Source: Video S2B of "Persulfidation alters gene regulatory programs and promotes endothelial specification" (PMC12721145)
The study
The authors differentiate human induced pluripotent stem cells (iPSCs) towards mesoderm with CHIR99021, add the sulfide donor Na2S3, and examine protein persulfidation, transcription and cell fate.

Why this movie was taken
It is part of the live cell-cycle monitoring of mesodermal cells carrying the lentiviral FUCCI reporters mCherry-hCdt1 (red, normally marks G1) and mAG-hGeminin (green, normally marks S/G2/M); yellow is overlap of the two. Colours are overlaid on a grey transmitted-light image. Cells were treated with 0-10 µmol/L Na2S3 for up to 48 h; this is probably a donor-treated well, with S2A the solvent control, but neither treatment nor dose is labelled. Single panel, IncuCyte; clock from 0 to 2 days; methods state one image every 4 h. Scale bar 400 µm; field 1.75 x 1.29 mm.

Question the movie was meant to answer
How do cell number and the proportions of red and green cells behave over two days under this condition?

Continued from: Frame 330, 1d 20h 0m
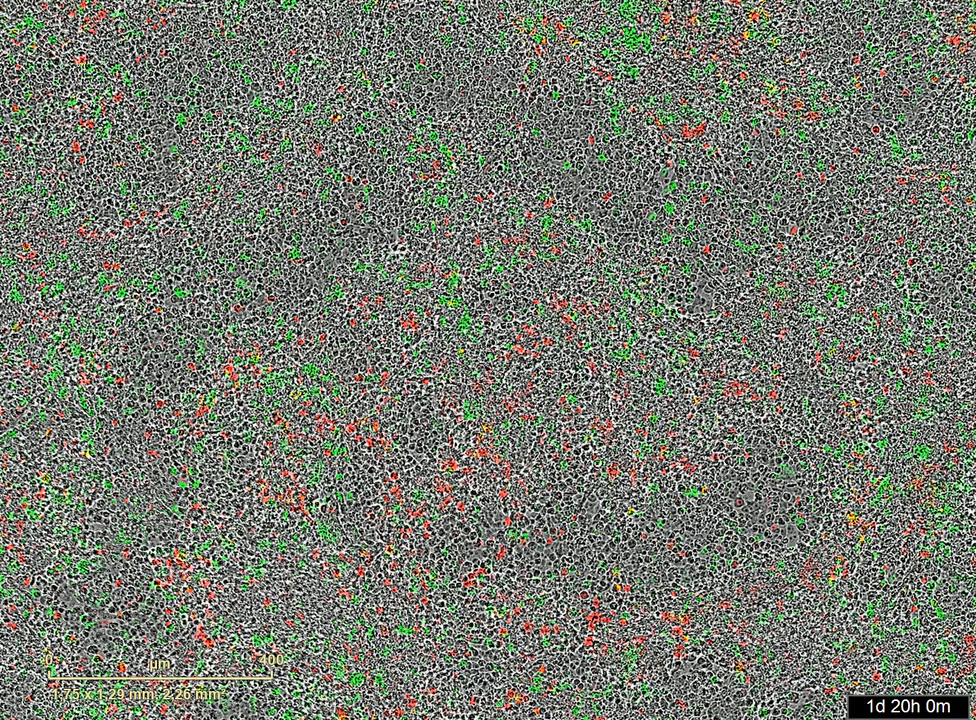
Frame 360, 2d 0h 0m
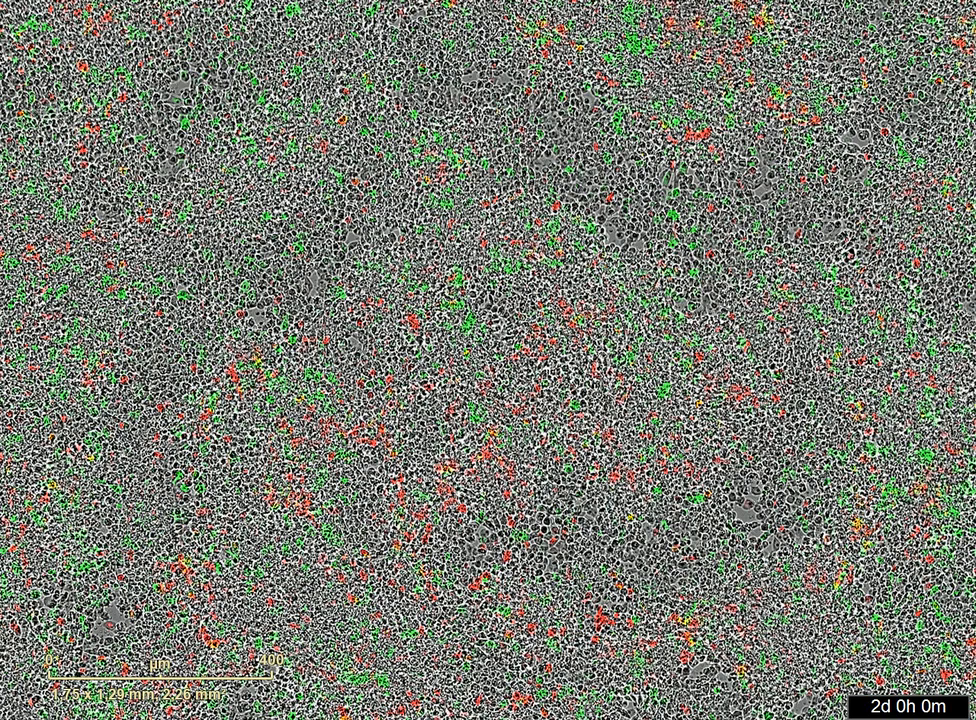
The sheet has almost stopped rearranging, yet small gaps now open in it. About 87% of Cdt1-positive cells or groups are Cdt1-positive at the same spot four hours later, against 13% by chance, and about three-quarters of Geminin-positive ones keep their state too. Hardly any Cdt1-positive spot has become Geminin-positive, so little S-phase entry is visible and the labelled cells look nearly stalled in their phases. That is stronger than a slightly longer G1, though it does not show permanent exit. Geminin falls only slightly, and it may mark slow or paused S/G2 cells.

Sharp-edged, smooth gaps have opened mostly within the sparsely labelled territories of outlined cells. They cover only about 0.2% of the field, the largest roughly 600 µm², a few cells wide. The lower-left one leaves a Cdt1-positive cell almost isolated. Their edges favour gaps over the very flat cells I also considered at 44 h. Tightly packed neighbours probably retract under tension; some cell loss may contribute, but there is no mass detachment. The companion mesodermal well, probably the control, shows no such gaps.

Over two days labelled cells went from Geminin dominance to a more even mix. The companion loses Geminin about ten hours sooner but keeps less than half as much Cdt1. One well each, with neither treatment labelled, cannot tie this to the donor.

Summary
CHIR99021-treated iPSC derivatives grow as a mesodermal sheet, and FUCCI reports each labelled cell's ubiquitin-ligase state: Geminin accumulates in S/G2/M, when APC/C-Cdh1 is off, while Cdt1 accumulates in G1 and is destroyed through SCF-Skp2 in S phase. At 0 h the sheet was nearly confluent and Geminin-positive cells dominated. By 4 h both reporters had risen three- to four-fold, too fast for division, so existing cells probably became detectable. Geminin plateaued at 8-12 h while small bare gaps filled, then declined and dispersed from 16 h as the sheet formed transient ridges. At 24 h Cdt1 stepped up, partly a change shared by the companion wells, and then held level. Geminin dropped by nearly half between 36 and 44 h without a matching Cdt1 rise, so reporter fading probably adds to slower cycling. From 36 h labelled cells increasingly held their place and phase, until by 44-48 h hardly any Cdt1-positive cell switched to Geminin. By 48 h small sharp-edged gaps had opened among sparsely labelled cells, probably through retraction under tension, without mass detachment.

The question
Partly. Cdt1's share of the labelled area rises from about 10% (4-12 h) to a quarter (24-36 h) and over two-fifths (48 h), but after 24 h this is mainly loss of Geminin. The late stall in reporter switching suggests very slow cycling at confluence, not a uniform G1 arrest, because many cells remain Geminin-positive. The 0 h frame is a poor baseline. Cell number is less clear: the sheet fills and packs more tightly by 12-24 h, which suggests growth, but overlap and changing texture prevent counting. Many cells are unlabelled, so proportions describe only a sample.

The companion mesodermal well, probably the solvent control, shows the same 4 h jump and 12 h Geminin peak. It then loses Geminin sooner (about 3% of the field by 36 h, against 7% here), keeps less than half as much Cdt1 at 48 h and opens no comparable gaps. Both wells reach similar Geminin by 48 h and both become static. If the labels are as supposed, more reporter stays visible with donor. One unlabelled field per condition, and possible differences in plating or reporter silencing, allow no firm sulfide effect.

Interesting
1. Labelled cells become fixed in place and phase. About half of the Cdt1-positive cells or groups at 36 h are still Cdt1-positive at the same spot at 48 h, well above chance, whereas G1 in human embryonic stem cells lasts 2-3 h (PMC5720591). High density lowers the S/G2/M fraction of pluripotent cells (PMC5989659), and mouse stem cells lose Geminin reporter as medium ages (PMC8915856), so crowding or depleted medium are likely causes, besides differentiation. I am confident of the persistence, not its cause. Tracking at 10-15 min intervals, EdU, Ki-67 and p27 staining, and lower seeding with frequent feeding would separate these.

2. Gaps open at 48 h mainly within sparsely labelled territories of outlined cells. These cells may have weaker adhesion or higher tension, or be dying. I am confident about the gaps, much less about the mechanism. E-cadherin, N-cadherin and Brachyury staining, a caspase dye, and low-dose blebbistatin would distinguish these.

3. Geminin fades late without Cdt1 replacing it in the same places, and reporter-poor territories persist. Silencing or poor lentiviral transduction seems likelier than a dim early G1, with moderate confidence. A constitutive nuclear marker, vector-copy PCR on sorted cells, and EdU would test this and show how much of the Geminin decline is genuine.

